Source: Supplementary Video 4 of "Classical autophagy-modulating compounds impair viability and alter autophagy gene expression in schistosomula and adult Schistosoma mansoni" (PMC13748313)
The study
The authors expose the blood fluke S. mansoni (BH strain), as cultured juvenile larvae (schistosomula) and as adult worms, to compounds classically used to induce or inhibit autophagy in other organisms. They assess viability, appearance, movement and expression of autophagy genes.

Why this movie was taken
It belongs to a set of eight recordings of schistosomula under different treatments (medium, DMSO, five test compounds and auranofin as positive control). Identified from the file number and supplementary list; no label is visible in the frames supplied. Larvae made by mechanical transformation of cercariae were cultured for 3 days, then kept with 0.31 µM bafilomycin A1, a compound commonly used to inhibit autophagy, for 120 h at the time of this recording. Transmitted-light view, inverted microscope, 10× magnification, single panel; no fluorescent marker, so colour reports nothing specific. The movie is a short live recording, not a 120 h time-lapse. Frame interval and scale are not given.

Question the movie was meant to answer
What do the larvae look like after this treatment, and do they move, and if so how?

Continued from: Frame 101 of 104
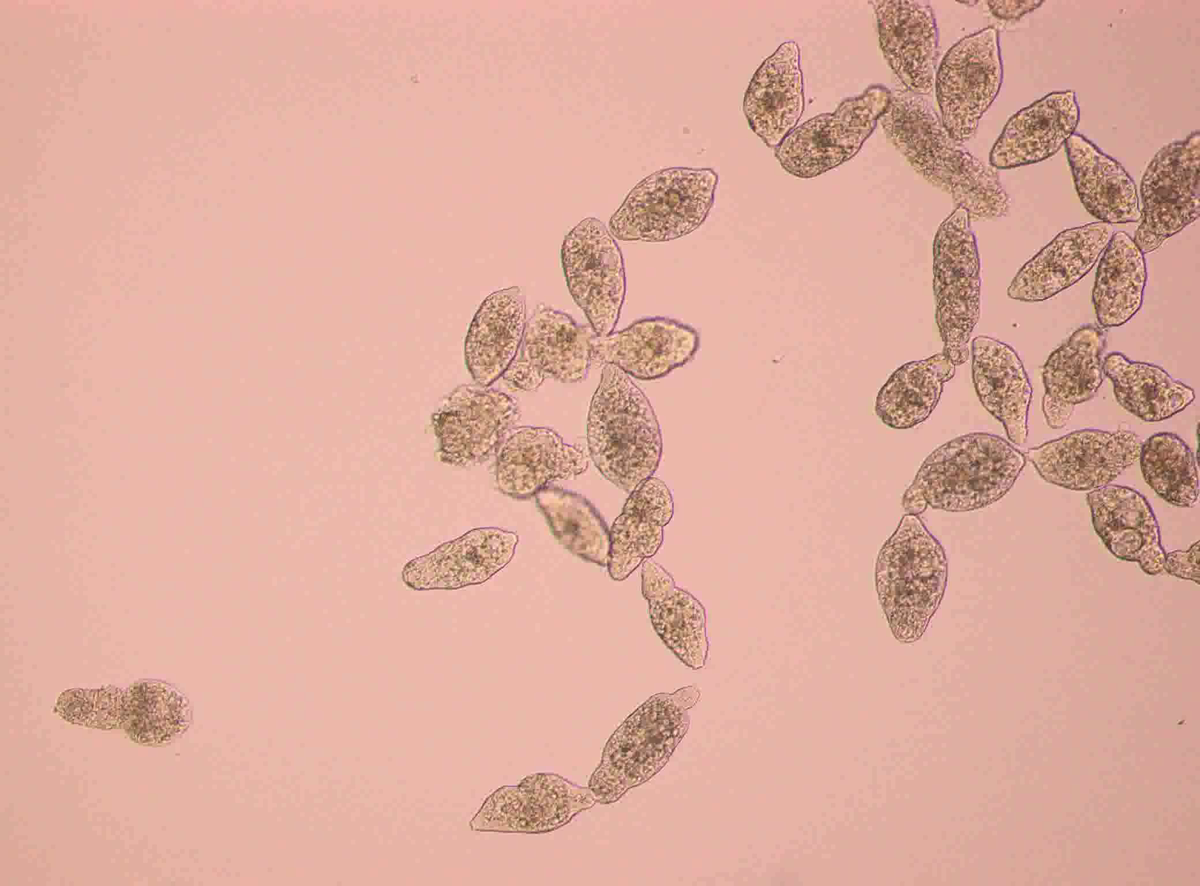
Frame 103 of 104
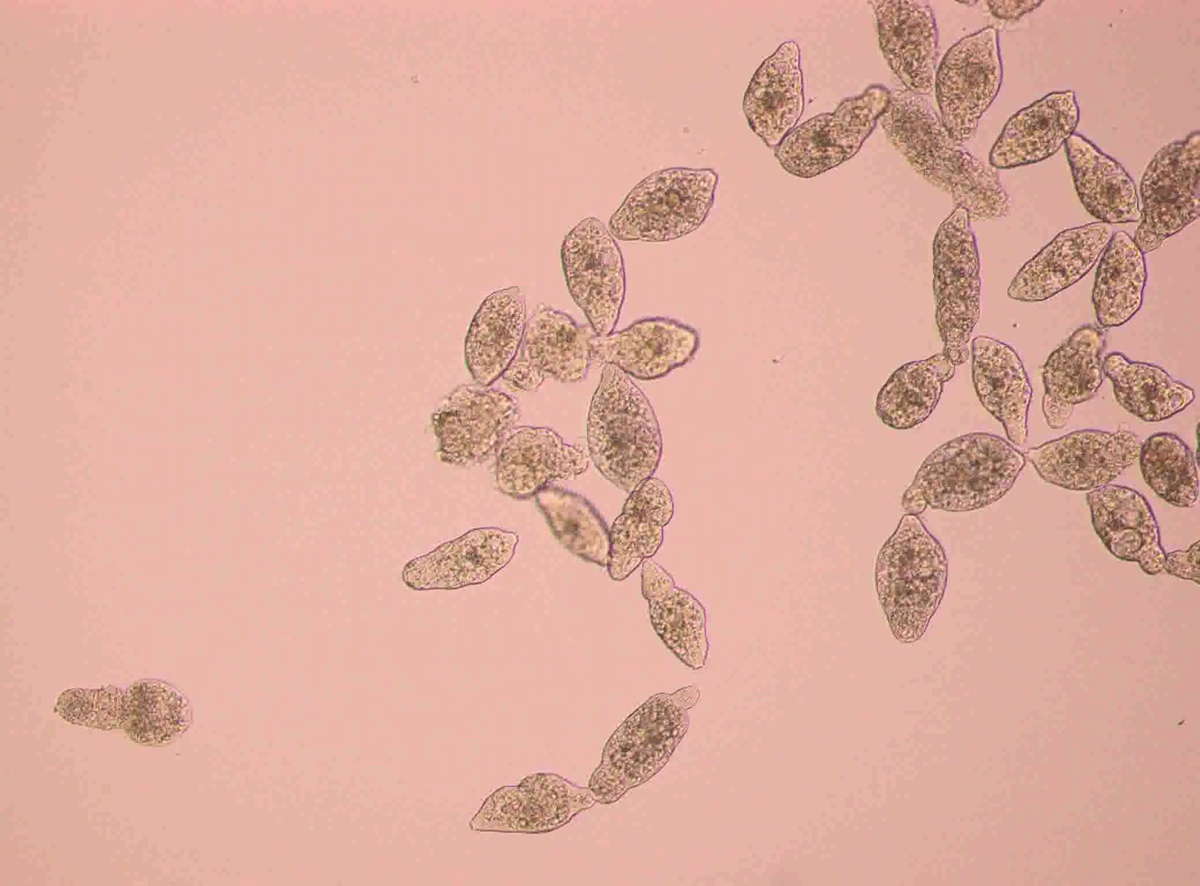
The larvae end the recording inactive, with no body lengthening, shortening or bending over these last frames. The short, knobbed larva beneath the slender one keeps its neck and its position. Its slow swing has neither continued nor reversed, so the case for residual circular-muscle activity is no stronger, although two frame steps are too few to dismiss it.

Across the clip, body lengths stayed constant to within about 3% while a few larvae drifted or turned as whole bodies. Most kept a continuous surface, and a minority had ragged or blebbed margins that did not visibly worsen. Neuromuscular function therefore appears more widely impaired than the visible tegument. In the study's medium and DMSO recordings at the same time point, most larvae bend or change length and look more translucent, so the stillness here is not just the effect of culture age or solvent. The auranofin larvae, the positive control, are likewise granular and still. Lost acidification, weakened nerve signalling or low energy could each underlie the bafilomycin result. Linking it to autophagy needs a direct measure of that pathway, and stillness alone does not show which larvae are dead.

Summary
Schistosomula move by alternating circular muscle, which lengthens the body, with longitudinal muscle, which shortens it, under nervous control inside a living syncytial tegument. After 120 h in bafilomycin A1, this cycle was not visible. From frame 1 to frame 103, none of the more than thirty larvae stretched and shortened, bent or crawled: body lengths stayed constant to within about 3%. What moved were whole bodies. The last larva of its chain swung sideways by about 6% of its length up to frame 40, then nearly stopped. The upper part of the crowded group drifted together, mostly between frames 54 and 91, while one of three touching tips separated slowly from the other two. A knobbed larva in that group swung one way by frame 10 and the other way by frame 101, and the top larva of the central chain settled by frame 103. These movements fit passive drift and pivoting best, with weak muscle activity possible. Most larvae kept a continuous surface around a coarsely granular interior, while a few were rounded or ragged throughout, without visibly worsening. Impaired nerve signalling, energy supply or acidification could explain this. Frame numbers are the only times available, since the interval is unknown.

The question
The movie answers it well for appearance and movement. At this time point, most larvae are spindle- or teardrop-shaped, granular and rather opaque but bounded by a smooth surface; a minority near the central chain, and one elongated larva in the crowded group, have blebbed or fuzzy margins (frames 1, 61 and 103). Coordinated motility is absent, and the only changes are small shifts and turns of unchanged bodies. The study's own controls support this reading: in medium and DMSO most larvae are longer, slimmer and more translucent, and in clips of roughly similar frame number they bend or change length, some by about one and a half times. Auranofin larvae are still and granular, like these. The medium field also holds one dark, motionless larva, so this state can occur without drug, but here it is the rule. Each condition is represented by a single field, and rare or very slow movements could be missed. The movie does not show which larvae are dead, or whether autophagy was inhibited.

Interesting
First, larvae with smooth and ragged surfaces are equally still. Neuromuscular failure may precede tegument damage or arise separately; I am fairly confident of the dissociation, not of its order. Daily filming of individual larvae with a membrane-integrity dye would show the order, and stimulation with serotonin, which excites schistosome movement (PMC3894222), or high potassium would test whether the muscle can still respond.

Second, the larvae are mostly short and plump beside the controls, and many hold a narrow waist or end-knob, including the isolated one. These could be sustained contractions, passive rounding or tegument bulges. The persistence is clear, the cause uncertain. Phalloidin staining of muscle and a muscle relaxant, compared with DMSO larvae, would separate them.

Third, many larvae meet at their tips, and so do most of the still auranofin larvae, whereas moving control larvae mostly lie apart. Motionless bodies may simply collect together, although suckers, secretions or sticky damaged tegument could hold them; one contact opens during the clip while others carry neighbours along. Larval density differs between fields, so confidence is low. Gentle flow would test adhesion, lectin staining could reveal secretions, and contact counts at matched density would show whether treatment matters.

